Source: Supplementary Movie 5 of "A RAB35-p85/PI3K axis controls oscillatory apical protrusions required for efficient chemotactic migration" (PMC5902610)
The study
The authors change the level of RAB35 in cultured cells, mainly mouse embryonic fibroblasts (MEFs), and study circular dorsal ruffles (CDRs), actin-rich structures that form on the upper surface of cells, together with protrusion of the cell edge and cell migration.

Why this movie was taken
It is part of the description of how CDRs and the cell edge move over time. The MEFs carry a doxycycline-inducible gene for HA-tagged human RAB35 and express EGFP-LifeAct, which labels actin filaments (shown in greyscale, brighter means more labelled actin). Two panels: top, -DOX, no doxycycline, RAB35 not induced (control); bottom, +DOX, doxycycline given to induce RAB35. Live time-lapse fluorescence microscopy, one image every 30 s for about 21 min; the printed clock runs from 00:00 to 00:20, apparently hours:minutes. Scale bar 20 µm according to the movie description (the legend of the related figure gives 50 µm).

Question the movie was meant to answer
How do actin structures and the cell edge behave over time in cells with and without induced RAB35?

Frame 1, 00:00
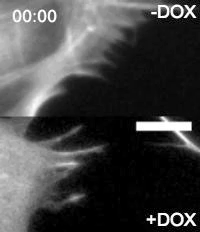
A fibroblast crawls by assembling actin against its plasma membrane: branched Arp2/3-driven networks push out flat lamellipodia, parallel bundles stiffen spikes and retraction fibres, and contractile myosin-bound bundles pull on adhesions and hold the edge in. Rac-type signalling can also raise actin on the upper surface as circular dorsal ruffles, rings that typically form and close within minutes. RAB35 works at the plasma membrane and on recycling endosomes, and in other cells it influences where actin regulators act; the experiment asks whether raising its level changes ruffling and edge movement.

At the start, the uninduced cell has a serrated margin, with short actin-rich points separated by small notches, beside a smooth, concave edge backed by a strong LifeAct band. That band is probably a contractile bundle spanning adhesions, with the points anchored to the substrate. The RAB35-induced cell shows more diffuse LifeAct signal in its body and sends out several separate, tapering actin-rich processes with little sheet between them; another cell's bright actin bundle lies across the gap. Neither cell shows a clear dorsal ring or broad, smooth lamellipodium. One frame cannot tell whether the processes are growing or left by retraction, nor whether the difference between these two cells comes from RAB35.

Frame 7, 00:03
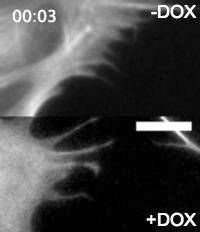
The RAB35-induced cell is pushing its processes outward, which answers the question left open at the start: they are growing, not merely fibres left by retraction. All four tips advance over three minutes, the third farthest, while the cell margin beside them creeps forward more slowly. Actin polymerising at the tips probably drives this, with bundling keeping the upper two nearly straight. The third process starts as a short bright rod, lengthens, curves and finally flares into a hooked tip, perhaps a small patch of branched actin or a fold of membrane lifting off the substrate. The lowest loses its dense LifeAct tip as it thins and lengthens, so bundled actin may be dispersing there, though a focus change could contribute. Between these two, the thin web resolves into a smooth concave edge.

The uninduced cell also extends its lowest spikes, which bend as they grow, but its contractile band and concave margin stay put. No dorsal ring appears in either cell.

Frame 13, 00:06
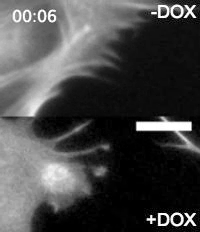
The RAB35-induced cell switches locally from making spikes to making a sheet, and begins to ruffle its upper surface. For about a minute its processes barely change. Then, within roughly 30 s, LifeAct brightens at the base of the third process while the lowest process broadens into a lobe, which spreads and fills the gap between the two. Such speed suggests branched Arp2/3 assembly triggered by a local Rac-type signal. The bright patch then grows to roughly 10 µm if the bar is 20 µm, and by 00:06 encloses a small, dimmer centre, so it may be a young dorsal ruffle beginning to open into a ring, though thickened, folded cytoplasm would also look bright.

The third process loses its visible shaft and leaves a compact actin knob, possibly still tethered by thin membrane. The second develops a similar knob as it draws back slightly, so outward growth of the spikes has stopped.

The uninduced cell only reshapes its spikes; its contractile band and concave margin hold, without a ruffle.

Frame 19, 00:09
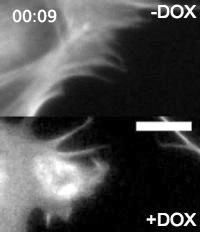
The RAB35-induced cell builds a true circular dorsal ruffle and begins to collapse it within three minutes, which settles the earlier doubt about thickened cytoplasm. Within about 30 s the patch spreads into a ring with a dim centre, which by 00:07 is nearly circular, strongly LifeAct-rich and about 17 µm across if the bar is 20 µm. An outward-travelling wave of Arp2/3-driven assembly, with filaments disassembling behind it, would give this pattern. From 00:08 the ring stretches toward the cell margin, then its rim breaks up and moves inward, leaving dense actin on one side and a smaller, irregular centre. Closure can seal macropinosomes in other cells, but none is resolved here.

Alongside, the sheet advances and joins the isolated knob, folding at its edge, so ring and protrusion may share a Rac-type signal. A small spike appears at the lower margin.

The uninduced cell slightly extends its curved spikes and forms no dorsal ring.

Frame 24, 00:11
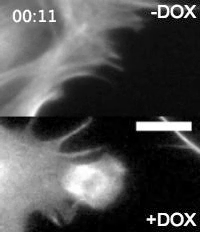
The RAB35-induced cell condenses its dorsal ruffle, then shows a ring again almost at once, so the collapse seen at 00:09 did not end the activity. Within 30 s the broken rim gathers into a compact, LifeAct-dense patch, so bright that a small opening could be hidden. By 00:10 it opens into a nearly circular ring, which narrows and then shifts toward the cell margin, leaving only diffuse LifeAct behind. A local signal that stays on and restarts Arp2/3-driven assembly could explain this; in other fibroblasts dorsal ruffles reappear at one site after as little as one minute (PMC4289068). The same ruffle briefly folding over its centre would look similar. Deeper in the cell body, a second dense LifeAct focus at the edge of the view brightens around 00:10 and then fades, probably separate actin activity, though too cropped to identify.

The sheet ahead keeps advancing and its hooked fold smooths into a rounded lobe, but the ring moves faster, about 11 µm against 7 µm if the bar is 20 µm, and so catches up without reaching the edge. Small spikes at the lower margin sway and become webbed, while the second process draws back slightly.

The uninduced cell broadens one upper point into a small lobe; its contractile band holds, and no ring forms.

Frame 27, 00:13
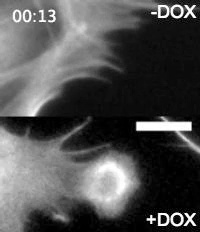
The RAB35-induced cell reopens its dorsal ring and carries it outward with the advancing sheet, so the narrowing at 00:11 did not end in closure. The LifeAct-dense rim first evens out around a dim centre. The centre then widens, and by 00:13 the densest actin has moved from the body-facing side to the side facing the margin, as the rear rim fades. The ring is therefore probably travelling by faster Arp2/3-driven assembly in front and disassembly behind, although the advancing sheet could also carry it. A band of weaker LifeAct still separates ring from edge, so they have not merged, and the edge moves roughly 5 µm if the bar is 20 µm while the ring moves farther and closes some of the gap.

Elsewhere this cell retracts: its upper margin draws back into a deeper concave arc, leaving a small spike that shortens to a stub, and the webbed lower spikes collapse into a small bright fold. The uppermost process persists beside this arc. Protrusion is becoming concentrated at the ruffling site; competition for actin or Rac activity is one possible reason.

In the uninduced cell, a small bulge beside the contractile band flattens, restoring a smooth concave edge; no ring forms.

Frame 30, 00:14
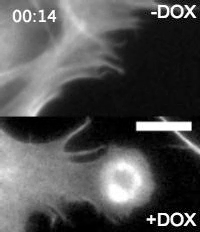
The RAB35-induced cell carries its dorsal ring forward in step with the leading sheet: ring and margin each advance roughly 5–6 µm in about 1.5 minutes if the bar is 20 µm, with the weaker LifeAct band still between them. This matching favours shared Rac-type signalling or physical coupling over a ring overtaking the edge.

The ring first opens toward the cell body, then its rim breaks into short segments, and by 00:14 it is continuous again around a smaller centre, thickest on the lower, body-facing side. Rebuilding of the rear rim argues against steady front assembly and rear loss; actin assembly probably restarts around the rim, although inward folding could also thicken it. The ring has not closed.

The sheet spreads against the neighbouring process, leaving a narrow gap between them, while the small stub on the upper concave margin nearly disappears and the small lower fold opens into thin fibres.

In the uninduced cell, the lowest curved spike draws back and its tip kinks toward the spike above. An internal actin bundle brightens behind the upper spikes, so this cell too remodels its actin, but its contractile band holds and no ring forms.

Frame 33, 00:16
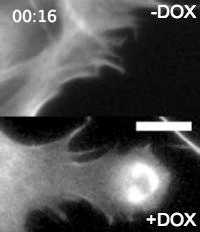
The RAB35-induced cell keeps its dorsal ring travelling with the leading sheet, each moving roughly 6 µm in 1.5 minutes if the bar is 20 µm, while LifeAct is redistributed around the rim. The body-facing side first thickens. The rim then splits into two dense arcs on its flanks, and by 00:16 the margin-facing side is strong again, with a gap toward the cell body. This repeats the 00:13 pattern, so assembly probably restarts at different parts of the rim in turn rather than running steadily in front, although tilting or folding of the ruffle could contribute. The ring has not closed.

The sheet's rounded margin becomes angular, drawing out small points, one of which sharpens into a spike: perhaps bundled actin pushing, or membrane held at adhesions. Behind the ring, its lower side settles into a smooth concave arc, suggesting tension between anchored points.

In the uninduced cell, the kinked tip withdraws into a blunt shoulder and an upper point hooks downward; the contractile band holds, without a ring.

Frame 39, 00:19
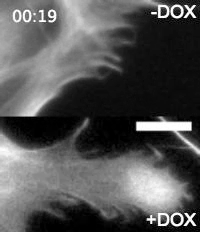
The RAB35-induced cell finally loses its dorsal ring, and its leading edge slows almost as soon as the ring is gone. Within 30 s of 00:16 the rim appears to fill its centre, though it is bright enough to hide a small opening. An off-centre opening near the margin shows again at 00:17, then fills by 00:18. Over the next minute the brightest LifeAct fades, but a broad, rimless patch of still-dense actin remains. Arp2/3-driven assembly has probably dropped toward the rate of filament turnover as the local signal weakens, although flattening of the ruffle into the sheet would also dim it. No macropinosome is resolved.

The leading sheet gains roughly 7 µm if the bar is 20 µm, but about 5 µm of this comes by 00:17, while the ring is still visible; its speed then falls from about 3.5 to about 1 µm per minute. That timing fits a shared signal or coupling between ring and edge. The front frays into small spikes, while the upper flank draws back, leaving a bright, swinging spike or fold. Behind it, the gap beside the second process partly fills.

In the uninduced cell, a new spike emerges beside the concave edge, then curls back toward its neighbour; the contractile band holds, without a ring.

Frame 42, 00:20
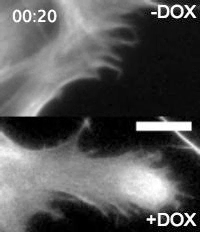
The RAB35-induced cell ends its advance and begins to draw its front back. Over 1.5 minutes the sheet recedes by about 3 µm if the bar is 20 µm, leaving thin, straight spikes that are probably retraction fibres still held at adhesions. The LifeAct-dense patch moves back with it by about 2 µm and brightens again, with no ring reopening, while LifeAct also rises in the sheet behind it. Renewed assembly could explain the brighter patch, but so could retraction piling cytoplasm into a thicker mound. Retraction begins within about two minutes of the ring's last appearance at 00:17, so ring and protrusion may share one fading signal.

On the upper flank, the swinging spike or fold softens into a ragged, thin lobe. The second process has been almost absorbed into the sheet, while the uppermost process persists and ends with a small splayed tip.

In the uninduced cell, the curled spike withdraws into the concave edge, its neighbour hooks downward, and the upper pair extends slightly. Its contractile band has dimmed somewhat but held its place without a ring, though one cell per condition cannot show that RAB35 causes the difference.

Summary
A fibroblast moves by balancing actin assembly at its membrane against contraction between adhesions. The uninduced cell kept that balance for the whole movie: its spikes bent, grew and withdrew and an internal bundle remodelled, beside a persistent actin band and concave edge, with no dorsal ring. The RAB35-induced cell extended spikes until about 00:03, then formed a sheet and an actin-dense patch at 00:06. The patch opened into a dorsal ring by 00:07, condensed and reopened around 00:10, and travelled outward behind the sheet's edge until 00:17. The ring then filled, the edge slowed at once, and after 00:19 the front retreated, leaving a dense mound and spikes at 00:20. If the bar is 20 µm, the ring was about 17 µm across at 00:07, and the front gained about 37 µm between 00:06 and 00:19, then lost about 3 µm. Arp2/3 assembly under a local Rac-type signal is a probable driver, but neither was imaged.

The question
The movie answers how actin and the edge behave in these two cells, but only partly answers what RAB35 does. In the induced cell, a long-lived, remodelling dorsal ring accompanied one concentrated protrusion (00:06, 00:13, 00:16); within about two minutes of the ring's last appearance, protrusion had stopped and the front began to withdraw (00:20). In the uninduced cell, the actin band dimmed but the concave edge changed little and no ring formed (00:00 to 00:20). There is only one cropped cell margin per condition, no view before induction, no RAB35 signal and no doxycycline control. The authors' Supplementary Movie 4 shows whole cells for an hour with the same contrast: rings recur at several margins of the induced cell, and none is evident in the uninduced one. Together they fit RAB35 promoting ruffling and the protrusion that accompanies it, but these few cells cannot establish cause or frequency.

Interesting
The ring caught up with the leading edge, then kept pace with it. Its centre lay about 20 µm behind the edge at 00:07 to 00:09 and about 12 µm behind from 00:13 to 00:17, if the bar is 20 µm; when the ring filled, the edge slowed from about 3.5 to 1 µm per minute. A shared signal, or membrane and actin coupling, could synchronise them. I am confident of the joint movement, not the cause. Local photoactivated Rac, or Arp2/3 inhibition during travel, with a Rac sensor, could test it.

The ring condensed and reopened, and its densest side changed (00:10 to 00:16). This may reflect an excitable assembly cycle, as repeated dorsal ruffles do in other fibroblasts (PMC4289068); folding is the main alternative, and the brightest frames could hide a small opening. My confidence is moderate. Fast volumetric imaging of actin, Arp2/3 and a membrane marker would separate them, and a dextran tracer would show whether closure takes up fluid.

The visible outer end of the uppermost process stayed nearly fixed from about 00:09 to 00:20, while its base moved outward and the neighbouring edge became a smooth concave arc. It may be held by an adhesion anchoring a tense edge. The view crops the process there, so its true tip may lie outside, and I am less sure of the mechanism. Paxillin imaging, laser cutting of the process and myosin inhibition would test it.

